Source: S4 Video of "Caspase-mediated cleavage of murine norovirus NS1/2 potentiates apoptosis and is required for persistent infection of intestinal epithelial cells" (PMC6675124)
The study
The authors compare murine norovirus strains, including a mutant whose NS1/2 protein lacks its caspase cleavage sites, in mice, myeloid cells and intestinal epithelial cells, and ask how NS1/2 cleavage relates to cell death and infection.

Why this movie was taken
It is the mock-infected (no virus) negative control for a set of live-imaging movies of virus-infected and staurosporine-treated cultures. The cells are M2C-CD300lf, a mouse colonic epithelial line transduced with the norovirus receptor CD300lf, seeded in a 96-well plate to form a monolayer. Single panel: phase contrast (grey) overlaid with Annexin V Green (exposed phosphatidylserine, an apoptosis marker) and Cytotox Red (enters cells whose membrane has become permeable). IncuCyte, 10x objective, one image every 30 min; the printed clock runs from day 0, 0:00 to day 2, 12:00 (60 h). Printed scale bar 300 µm; printed field size 1.70 x 1.27 mm.

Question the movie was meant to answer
Without virus, how do monolayer coverage, Annexin V signal and Cytotox signal behave over the recording?

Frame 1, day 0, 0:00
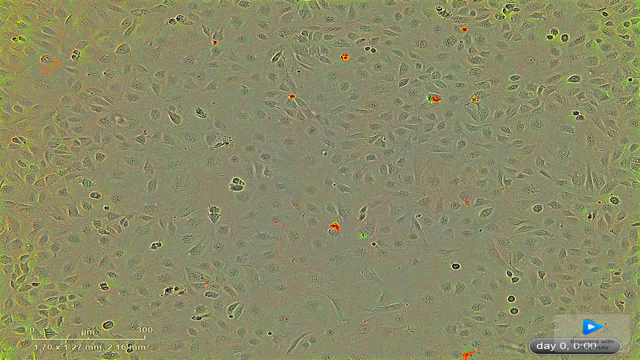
These mouse colonic epithelial cells are alive, spread and still building their sheet, with only a low background of death. M2C-CD300lf cells attach to plastic, flatten, crawl and divide until neighbours crowd one another. Here they carry CD300lf, the norovirus receptor, but meet no virus, so the well measures the line's own growth and turnover. Healthy cells keep phosphatidylserine on the inner membrane leaflet. Apoptotic caspases disable the flippases and activate a scramblase, exposing the lipid to Annexin V, while Cytotox enters only once the membrane leaks. In culture, where dead cells are not cleared by phagocytes, apoptotic cells usually become leaky later, so Annexin V alone suggests early apoptosis and Cytotox marks late or lytic death.

At the start, most cells are flat, polygonal or spindle-shaped, with speckled nuclei that probably show nucleoli. They lie closer together toward the sides than in the centre, where broad, thin cells make it hard to tell spread cytoplasm from bare plastic. Scattered rounded, refractile cells, some paired, could be dividing or poorly attached. About ten cells or remnants hold Cytotox, and few show distinct Annexin V, probably casualties of seeding. The diffuse Annexin V-channel haze at the margins follows no cell outlines, so it is likely background rather than apoptosis.

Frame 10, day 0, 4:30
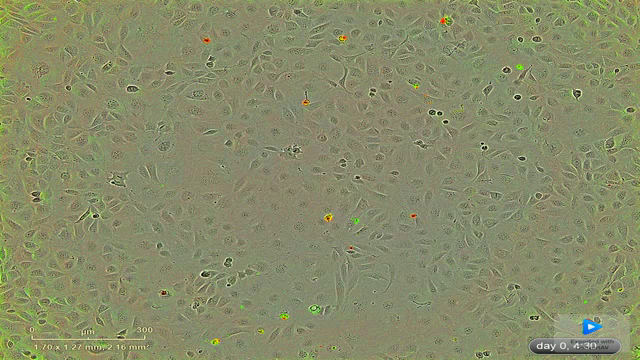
The colonic epithelial cells are still dividing and spreading, and death stays sparse. Rounded, refractile cells appear at new places within 30 to 60 minutes while others disappear, and some become touching pairs before the area holds only flat cells. That tempo fits mitotic rounding, cytokinesis and respreading, so many of the rounded cells I left open earlier were probably dividing. The central cells look somewhat closer together, though the gain in coverage is modest.

One cell toward the lower left shows the other fate. It is dark and rounded at 1:00, blebbed by 2:00, Cytotox-positive by 3:00, and still a shrunken remnant at 4:30. Blebbing suggests apoptosis, but no clear Annexin V phase precedes its leakage, so the markers alone do not establish the route. Two other bodies near the lower edge appear at 1:30 already carrying both markers, where only flat, unmarked cells lay at 1:00, so they probably settled from the medium as seeding casualties rather than dying in place. Cytotox remains in only about ten cells or remnants. Some old remnants lose Cytotox, probably as their DNA degrades or washes away, so these counts are not cumulative deaths.

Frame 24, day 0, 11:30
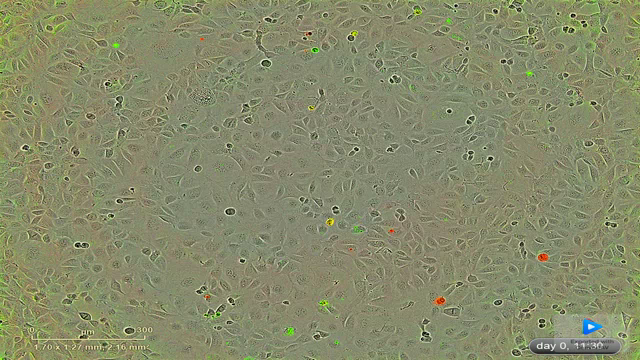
The colonic epithelial cells are filling the centre of their sheet, with division outpacing sparse death. Flat cells now sit closer together there, and rounded cells and touching pairs are more numerous than at 4:30, probably mostly mitoses and new daughters. Proliferation probably drives most of this gain, with crawling and respreading distributing the daughters.

One cell in the lower centre shows the clear Annexin V phase missing from the earlier death. It is rounded with an Annexin V rim at 4:30, strongly positive from 5:00 to 8:00, collapsed by 8:30 and Cytotox-positive by 9:00, then a shrunken remnant. Phosphatidylserine exposure thus precedes detectable leakage by at least four and a half hours, fitting apoptosis followed by secondary necrosis in the absence of phagocytes.

Two cells toward the lower right become Cytotox-positive at 11:00 with no Annexin V phase. One had darkened and shrunk since about 9:30, but the other was still flat at 10:30, which makes direct lysis likelier for it.

An upper-left cell fills with small vacuoles from about 9:00 and spreads by 11:30 with neither marker, so it is alive; swollen endosomes or macropinosomes are a guess. Labelled cells remain few, with no spreading focus of death.

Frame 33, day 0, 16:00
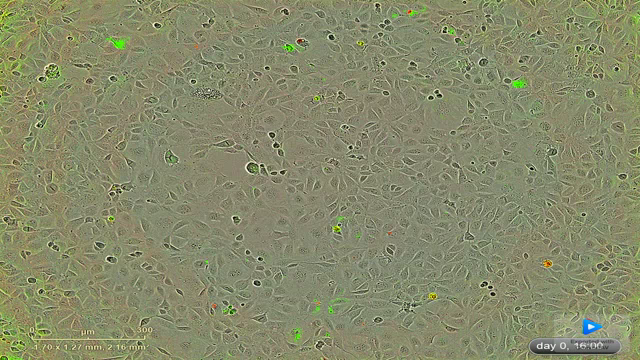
The colonic epithelial sheet keeps filling its centre, where flat cells lie somewhat closer together and rounded cells and pairs still come and go. Death remains scattered, but it follows more than one order of events.

One cell on the left is rounded at 11:30, blebbed with weak Annexin V at 12:00, and shrunken with both markers by 13:00. Its exposure-to-leakage interval is an hour or less, against more than four hours in the earlier case. The two Cytotox-first cells toward the lower right gain overlapping Annexin V, clear by 15:00 to 16:00. Annexin V can enter through a broken membrane and bind inner-leaflet phosphatidylserine, so this late signal does not establish apoptosis and fits primary lysis at least as well.

Two compact Annexin V spots, at upper left and upper right, spread from about 14:00 into patches several times larger that follow the outlines of flat, angular cells, with no blebbing and no Cytotox. Living cells that have taken up labelled debris or probe would look like this; reversible phosphatidylserine exposure is possible too. Elsewhere at upper left, a large bubbly cell appears at 16:00, where only flat cells lay at 15:30, without clear Cytotox, perhaps an early death. The vacuolated cell stays flat and unmarked, its vacuoles still multiplying.

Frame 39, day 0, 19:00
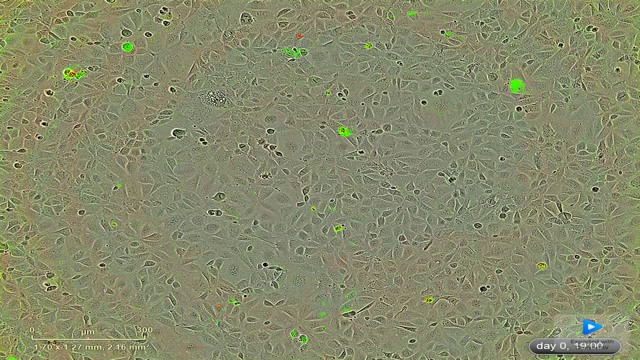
The colonic epithelial sheet keeps closing by division. Rounded cells and pairs still come and go, and the thinly covered patch left of centre now holds more flat cells.

The bubbly upper-left cell was indeed dying. It blebs widely by 16:30, gains clear Annexin V around its fragments by 18:00 and strong Cytotox by 18:30. Blebbing before phosphatidylserine exposure fits apoptosis, with the membrane failing soon afterwards. In the upper centre, a cell rounded at 16:00 is broken and Annexin V-positive by 16:30, and its core takes up Cytotox from 18:00. Exposure leads leakage by about an hour and a half here, so the gap between markers varies from cell to cell.

The upper-left Annexin V patch contracts abruptly into one round body between 18:00 and 18:30, without Cytotox. It therefore belongs to a single cell whose membrane still holds; mitotic rounding, partial detachment or early death could each explain the change. The upper-right patch remains broad and also Cytotox-negative. Death still involves isolated cells, with no spread to neighbours.

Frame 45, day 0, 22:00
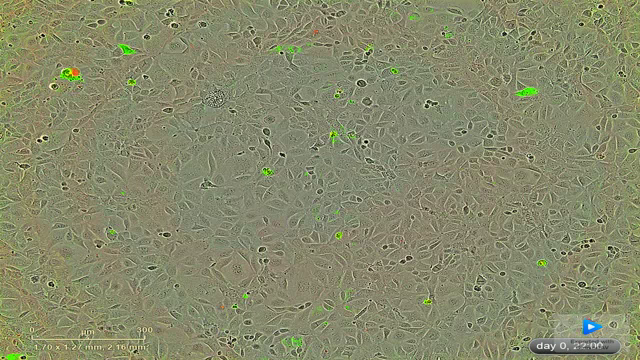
The colonic epithelial cells keep dividing and tightening the sheet, with rounded cells and pairs appearing and resolving among flat neighbours. Not every rounded cell is mitotic: a cluster of about three in the upper right stays rounded for the whole three hours without either marker, so it is probably loosely attached.

The two brightest Annexin V cells look alive. The upper-left one respreads from about 20:30 and is flat and angular by 22:00, while the upper-right one stretches between 19:30 and 20:30, then shortens, both without Cytotox. Reversible phosphatidylserine exposure, internalised probe or autofluorescence could explain their signal, so brightness alone is not a death count.

Turnover continues elsewhere. A cell left of centre is shrunken and blebbed from 19:00 with neither marker, gains Annexin V at 20:30 and a Cytotox tinge by 21:30, which fits apoptosis leaking about an hour after exposure. The upper-centre casualty sheds its label at 20:30: a compact, Cytotox-tinged remnant moves off while faint puncta scatter over the flat cells beside it. The earlier upper-left casualty now has a compact, intense Cytotox body beside Annexin V-positive remains. The vacuolated cell, its vacuoles now larger, stays unmarked.

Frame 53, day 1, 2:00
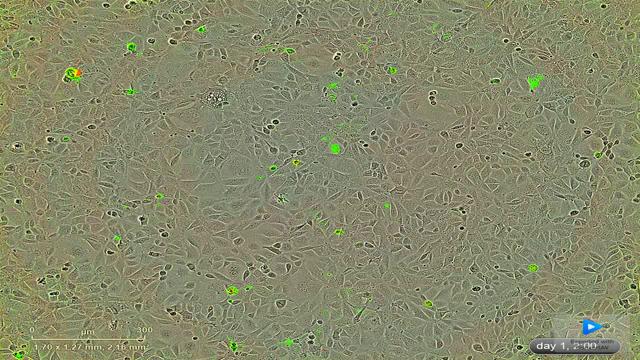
The colonic epithelial sheet now looks nearly continuous, and division keeps packing cells into it: touching pairs appear and flatten within 30 to 60 minutes. The upper-right trio, by contrast, stays rounded and unmarked for about seven hours in total, which supports loose attachment rather than mitosis.

The bright Annexin V cells still behave like living ones. The upper-right cell changes from elongated to broad and angular by 23:30, and the upper-left one rounds again between 1:30 and 2:00, neither with clear Cytotox. A third such patch forms near the centre from the remnant of the upper-centre casualty. The remnant, still compact and Cytotox-tinged at 22:30, broadens from 23:30 and by 0:00 is a larger, smooth patch on flat cells without Cytotox. A living neighbour has probably engulfed it, as intestinal epithelial cells can do elsewhere (PMC10837083), though flattening debris is not excluded.

Apoptosis continues at isolated sites. The cell left of centre shrinks to a compact Annexin V body. At lower left, a cell blebs unmarked at 1:00 to 1:30 and carries both markers by 2:00, so exposure and leakage fall within one frame interval. In the upper right, another cell blebs at 1:00 and gains weak Annexin V by 2:00. Cytotox remains rare.

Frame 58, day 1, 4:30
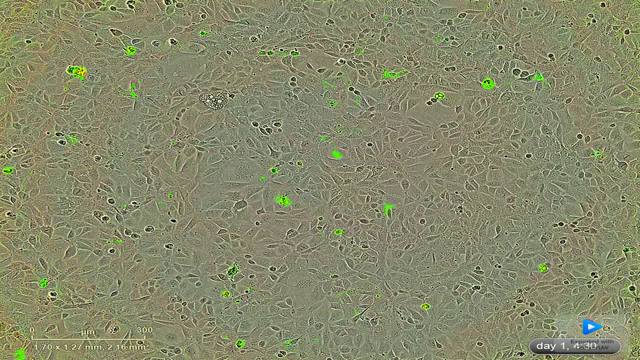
Apoptosis has become a little more frequent within the packed colonic epithelial sheet, but still strikes single, separated cells. A cell just below the centre is already blebbed and unmarked at 2:00, gains weak Annexin V at 2:30 and strong signal by 3:00. Its core takes up Cytotox from about 3:30, so its membrane leaks roughly an hour after exposure. A lower-left cell repeats the early steps, blebbed at 4:00 and Annexin V-positive at 4:30, with its membrane still excluding Cytotox. In the upper right, the cell that blebbed at 1:00 swells into a round, strongly Annexin V-positive body by 3:00.

One member of the upper-right trio, unmarked for so long, turns bubbly at 3:30 and Annexin V-positive by 4:00. Loose attachment may have led to anoikis, apoptosis from lost adhesion, or the cell may have been failing all along.

Two small Annexin V spots, in the upper centre and right of centre, become broader, irregular patches. Uptake of debris by living neighbours would fit, but is unproven. Rounded pairs still come and go, so division probably continues to replace losses, and the sheet stays nearly continuous.

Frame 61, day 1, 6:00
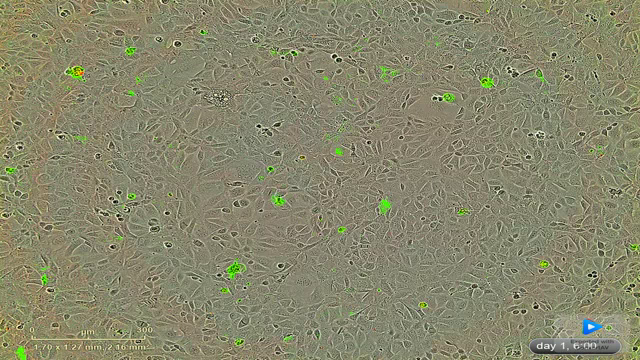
The colonic epithelial sheet keeps pairing division with isolated death, and both now show clear sequences. Left of centre, one cell is still broad at 4:30, rounded by 5:00 and a touching pair by 5:30, which have not yet flattened at 6:00. This fits mitotic rounding followed by cytokinesis, and directly supports division in the nearly continuous sheet.

The blebbed lower-left cell becomes strongly Annexin V-positive by 5:00, then its signal spreads over an irregular cluster by 6:00 without clear Cytotox, probably as apoptotic fragments separate while their membranes still hold. The swollen Annexin V-positive cell at upper right gains a faint Cytotox tinge from about 5:00, some three hours after first exposure. The dying member of the trio also gains Annexin V, but its adjacent rounded companions stay unmarked. On the right, another cell is rounded at 5:30 and blebbed at 6:00 with neither marker, perhaps an early death.

The bright patch right of centre broadens without Cytotox, fitting a living, respreading cell. The vacuolated cell at upper left, its vacuoles now large and refractile, stays unmarked throughout, so vacuolation is not an early step of apoptosis here.

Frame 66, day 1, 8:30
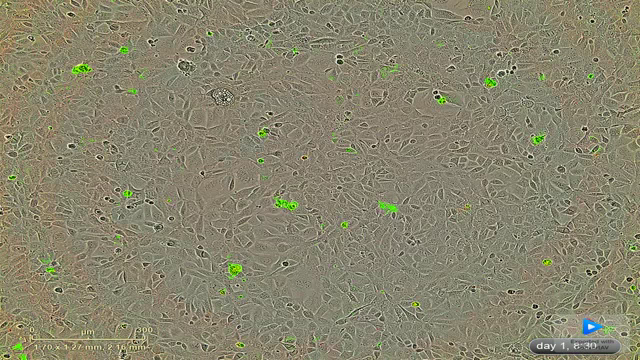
Apoptosis in the colonic epithelial sheet is running through a repeatable sequence. The blebbed, unmarked cell on the right was indeed dying: it gains weak Annexin V around 7:00 and strong signal by 7:30, so blebbing precedes clear phosphatidylserine exposure by about an hour and a half here. A small blebbed cluster left of centre turns Annexin V-positive from 6:30. The lower-left casualty, blebbed at 4:00, becomes Cytotox-positive by 6:30, fitting secondary necrosis within about two hours of exposure.

Just below and left of centre, new dark, rounded bodies appear against an Annexin V-positive remnant at 7:00 and are labelled by 8:00 to 8:30. This could be a neighbour dying, by chance or after local loss of adhesion, but fragments of the first cell are not excluded. Labelling does not spread further into the sheet.

The bright cell right of centre stretches without Cytotox, supporting a living cell. The sheet stays nearly continuous and rounded pairs still come and go, although one upper-centre pair persists throughout, so not every pair is a fresh division.

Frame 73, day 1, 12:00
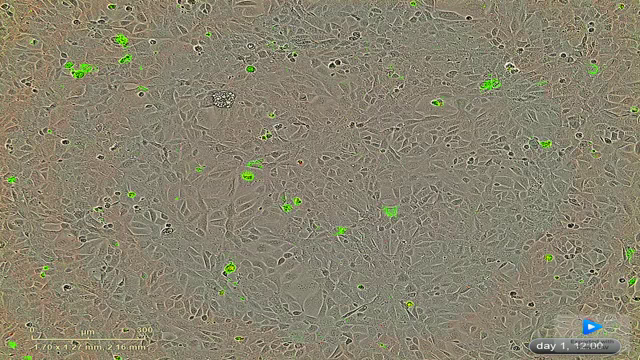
Apoptosis keeps removing single cells from the nearly continuous colonic epithelial sheet. Left of centre, one cell blebs without either marker at 10:00 and is strongly Annexin V-positive by 11:00. Its signal spreads over a broader body by 12:00 without clear Cytotox, so the membrane probably still holds. The casualty on the right has gone further: its core takes up Cytotox by 9:30, about two and a half hours after Annexin V first showed. In contrast, a round Annexin V cell in the upper left appears by 9:00 with no visible blebbing and barely changes for three hours. It may have died quickly there or drifted in already dying.

Blebbing alone does not commit a cell to death here: a rounded, bubbly cell beside the vacuolated one flattens between 8:30 and 9:30 and merges into the sheet unmarked. The vacuolated cell also remains unmarked.

Two Annexin V patches at upper left enlarge or newly appear, and the bright cell right of centre broadens; respreading cells or debris uptake remain possible. Cytotox stays rare. A cell left of centre rounds at 10:30, is a touching pair at 11:00 and has flattened by 11:30, so division continues.

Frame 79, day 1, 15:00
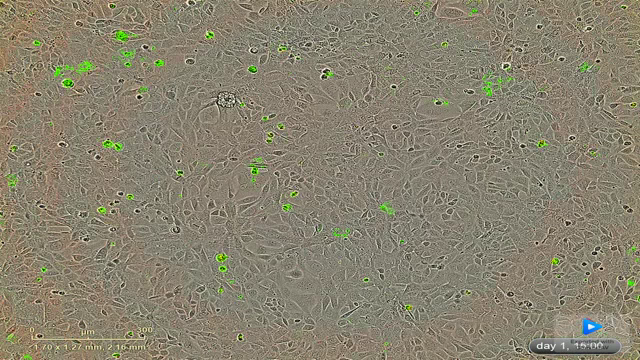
Apoptosis is visiting more sites in the colonic epithelial sheet, still without an expanding focus, and it can take cells in adjacent pairs. At mid-left, dark rounded bodies appear by 12:30 and bleb by 13:00. One exposes phosphatidylserine by 14:00 and both do by 14:30. They could be sister cells sharing a fate, two neighbours, or halves of one fragmenting cell. To their lower right, a cell rounded at 13:30 is Annexin V-positive by 14:00, so the blebbing phase can be brief or missed between frames. Cytotox remains rare, so most membranes probably still hold.

The broad Annexin V patches at upper right and near the centre separate into dimmer puncta. The upper-right one is what is left of the cell that swelled and leaked there earlier, so this is a dead cell coming apart; its fragments scatter over flat cells, which may be taking them up. The bright cell right of centre contracts around 13:30 and re-extends, again behaving as alive. The vacuolated cell becomes more compact but stays largely unmarked, and the sheet remains nearly continuous despite these losses.

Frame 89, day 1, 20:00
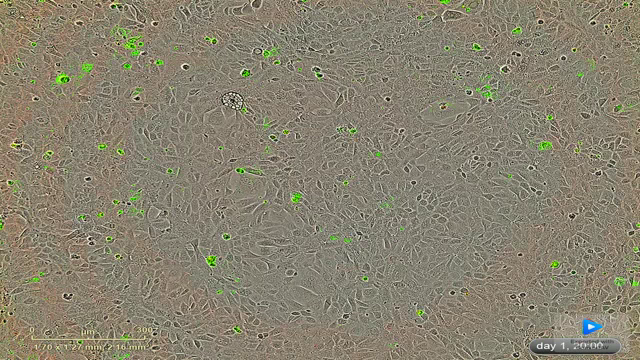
Living neighbours are probably clearing some apoptotic remains from the colonic epithelial sheet. At lower left, an Annexin V-positive cell splits while a dark rounded body beside it also becomes labelled by 15:30, leaving several small bodies by 16:00. Two compact remnants beside them broaden by 18:30, then dim to irregular puncta over flat cells by 20:00. Uptake by epithelial neighbours fits, though simple dispersal remains possible. Near the centre and below it, two pairs of Annexin V bodies become single, broader patches, through engulfment by one cell or clumping.

The two mid-left bodies move apart and shrink without clear Cytotox. They behave as separate remains, but this does not settle whether they came from one cell or two.

New apoptosis continues: a rounded cell at far left blebs by 19:00 and gains Annexin V by 20:00, and another blebbed, Annexin V-positive cell appears near the centre. Labelled sites stay scattered, Cytotox remains rare, and the sheet holds its near-complete cover. The vacuolated cell is still largely unmarked, so vacuolation has not led to death so far.

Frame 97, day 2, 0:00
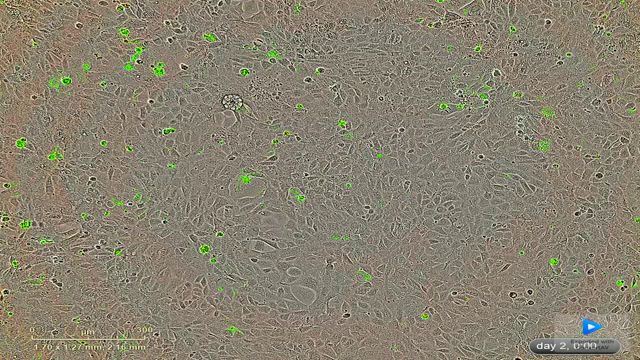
Apoptosis keeps starting at separate places in the colonic epithelial sheet, with phosphatidylserine exposure again usually following blebbing. At upper left, a newly blebbing cell carries little Annexin V at 20:30, is clearly positive by 22:00 and forms a bright, lobed cluster by 23:30. The blebbed far-left cell becomes strongly positive by 21:30, and its neighbour a little to the right by 20:30. Both far-left cells carry a faint, brief Cytotox tinge, so they may be starting to leak; the upper-left cluster shows none that lasts.

An Annexin V-positive pair left of the vacuolated cell appears already rounded between 20:00 and 20:30, then barely changes. That abruptness fits dying cells settling from the medium better than death in place. On the right, a cluster of bubbly cells is present by 23:30 without either marker; it may be early death, though blebbing here can reverse.

Left of centre, a compact Annexin V body spreads from about 22:00 into an irregular patch over a very large flat cell, again compatible with uptake of remains. The sheet stays nearly continuous, so losses have not opened it.

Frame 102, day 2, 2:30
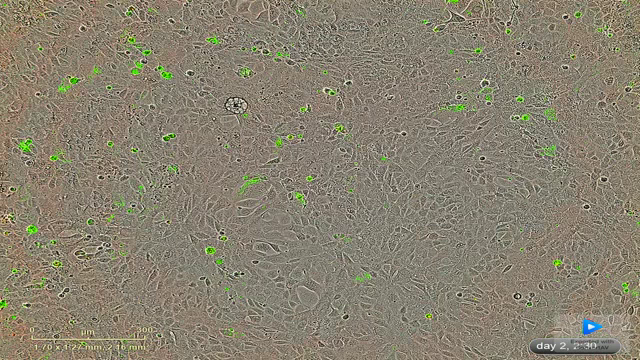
The colonic epithelial sheet absorbs another round of isolated apoptosis while staying nearly continuous. The bubbly, unmarked cluster on the right breaks up between 0:00 and 1:00, and one compact Annexin V-positive body persists close by through 2:30. At least one of those cells was therefore probably dying; the others may have reflattened or dispersed.

Remains keep breaking apart elsewhere. The lobed upper-left cluster separates into distinct Annexin V bodies, and the far-left casualty spreads into irregular fragments, both without clear Cytotox. Left of centre, dark granules gather around 1:00 and then scatter over flat cells largely unmarked, perhaps a cell fragmenting before phosphatidylserine exposure is detectable, or drifting debris.

Two patches fit label passing onto spread cells. At upper right, the last labelled body of the former trio, which sits on a very large, flat cell roughly 100 µm long, and a second body beside it turn from compact at 0:30 into a streak along that cell's edge from 1:00. Left of centre, the broad patch narrows into a crescent by 2:00 to 2:30. The vacuolated cell rounds up further, but gains no clear label of its own.

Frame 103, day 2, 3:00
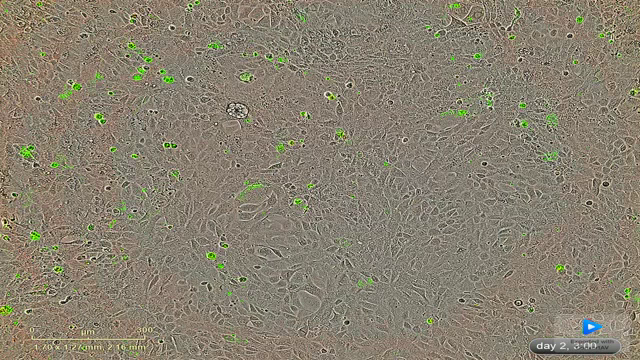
Apoptotic remains keep accumulating as separate events on the nearly continuous colonic epithelial sheet, with little change in coverage over this half hour. At upper left, a touching pair of compact, strongly Annexin V-positive bodies appears where there was no labelled or blebbing cell at 2:30. Arriving already rounded and labelled fits dying cells settling or drifting in, as suggested for the pair left of the vacuolated cell, although rapid death in place between frames is possible. That older pair persists, its two bodies now slightly more separate.

At upper right, a rounded, unmarked cell breaks into dark granules. The scattered Annexin V among them was already there at 2:30, in bodies just below it, and has not yet grown, so the cell is probably fragmenting before its own phosphatidylserine exposure is detectable.

None of these sites shows clear Cytotox, so their membranes probably still exclude the dye. The vacuolated cell remains largely unmarked, and the crescent-shaped patch left of centre persists over flat cells.

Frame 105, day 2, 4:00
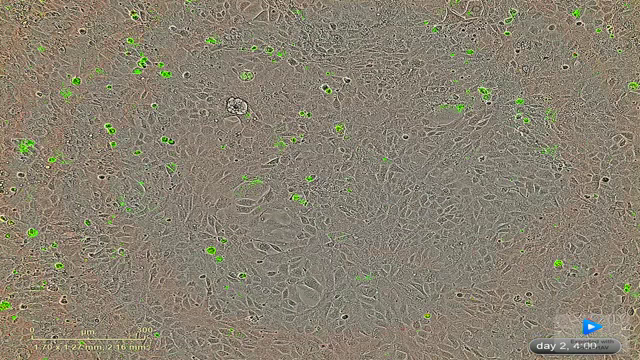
Apoptosis in the colonic epithelial sheet progresses at existing sites over this hour, and loose dying cells move across its surface without opening it. At upper right, the granular cell draws into a compact, lobed, strongly positive body by 4:00, and the labelled area there roughly doubles between 3:00 and 4:00. That favours its own phosphatidylserine exposure on top of the older labelled bodies beneath it, and the absence of clear Cytotox suggests its membrane still holds.

The newly arrived upper-left pair turns by 3:30 and shifts roughly two cell widths in all by 4:00, while its two bodies stay together. Cells anchored in the sheet would not be expected to roll like this, so the pair is probably detached, which strengthens the idea that it drifted in already dying. The far-left remains loosen into more separate fragments.

The crescent-shaped patch still follows the edge of a large flat cell left of centre, compatible with carried debris or probe. The vacuolated cell stays largely unmarked.

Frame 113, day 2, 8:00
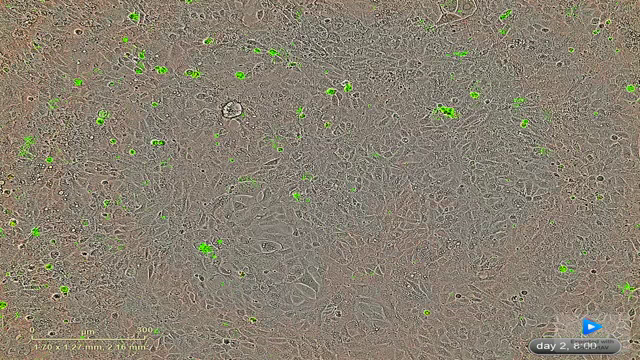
Apoptosis starts anew at separate sites in the colonic epithelial sheet, while earlier casualties fragment. To the left of and above the vacuolated cell, dark, rounded, unmarked cells form a pair by 6:00. One gains Annexin V by 6:30 and both are labelled by 7:30 to 8:00, so rounding again comes before clear phosphatidylserine exposure.

At upper right, the very large flat cell whose edge carried the Annexin V streak shrinks from view, and at 6:00 dark rounded bodies stand in its place. They become a bright, lobed cluster by 8:00. That cell, or one beside it, has probably died, so carrying label did not guarantee survival.

The upper-left pair turns again and one of its bodies becomes granular, while the pair left of the vacuolated cell also rotates repeatedly, so both are probably detached. A lower-left body spreads into a lobed cluster. Cytotox stays rare and the vacuolated cell remains largely unmarked.

The sheet stays nearly continuous, but its left part is turning coarsely granular, with dark and refractile specks over the cells and mostly no marker. Crowded or piled cells, vacuole-filled stressed cells and settled debris would all look like this.

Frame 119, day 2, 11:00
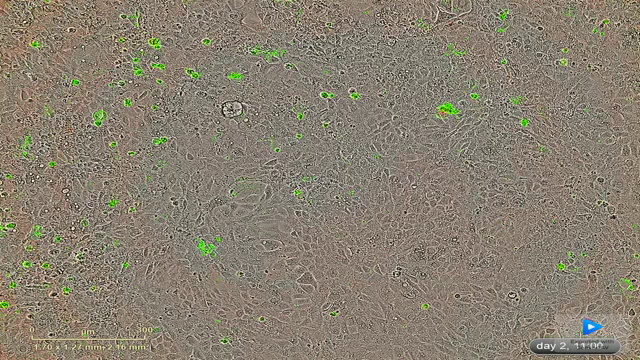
Apoptosis in the colonic epithelial sheet reaches its late, leaky stage at one site while beginning at others. The lobed Annexin V cluster at upper right, rounded since about 6:00, holds a Cytotox-positive patch from 8:30 that persists to 11:00. Its membranes have therefore partly failed within about two and a half hours of rounding, fitting secondary necrosis and strengthening the view that this cell died.

Further toward the upper right, a bubbly, unmarked cell visible by 9:30 gains Annexin V by 11:00, again with blebbing first. Below and right of centre, dark granular bodies appear at 10:30 and form a blebbed, unmarked cluster at 11:00, probably early apoptosis, although drifting debris is possible.

The crescent left of centre reopens into a faint, broad outline over its flat cell, still fitting label carried by a living neighbour. Some older upper-centre remains flatten into diffuse patches, by uptake or dispersal. The vacuolated cell stays largely unmarked and the sheet nearly continuous.

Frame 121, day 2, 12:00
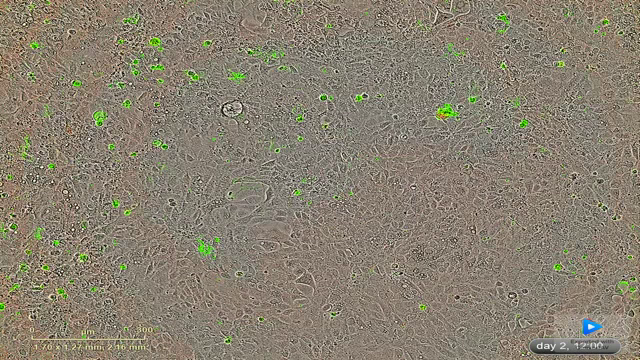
The mock-infected colonic epithelial sheet ends the recording nearly continuous, with apoptosis still striking isolated cells. At lower left, a blebbed cell unmarked at 11:00 is clearly Annexin V-positive by 11:30 and stays so at 12:00 without clear Cytotox, so phosphatidylserine exposure again follows blebbing while the membrane probably holds. The leaky upper-right cluster keeps its Cytotox patch, fitting continued secondary necrosis. The blebbed cluster below and right of centre becomes less distinct without gaining clear Annexin V, which weakens my reading of early apoptosis. The pair left of the vacuolated cell turns and separates slightly, as detached cells would, and the vacuolated cell itself remains largely unmarked.

Over 60 hours without virus, the sheet filled in and distinct Annexin V sites away from the margins rose from about five in the first five hours to nearly fifty, while Cytotox sites fell from about eleven to one or two. Because remains linger, drift and fragment, and some living cells probably carry label, the Annexin V rise overstates current death. The left part of the sheet ends coarsely granular and speckled, mostly unmarked, so some cells there may be stressed, though crowding or settled debris could look the same. Crowding, ageing medium or poor adhesion could contribute to this baseline, but the movie cannot separate them.

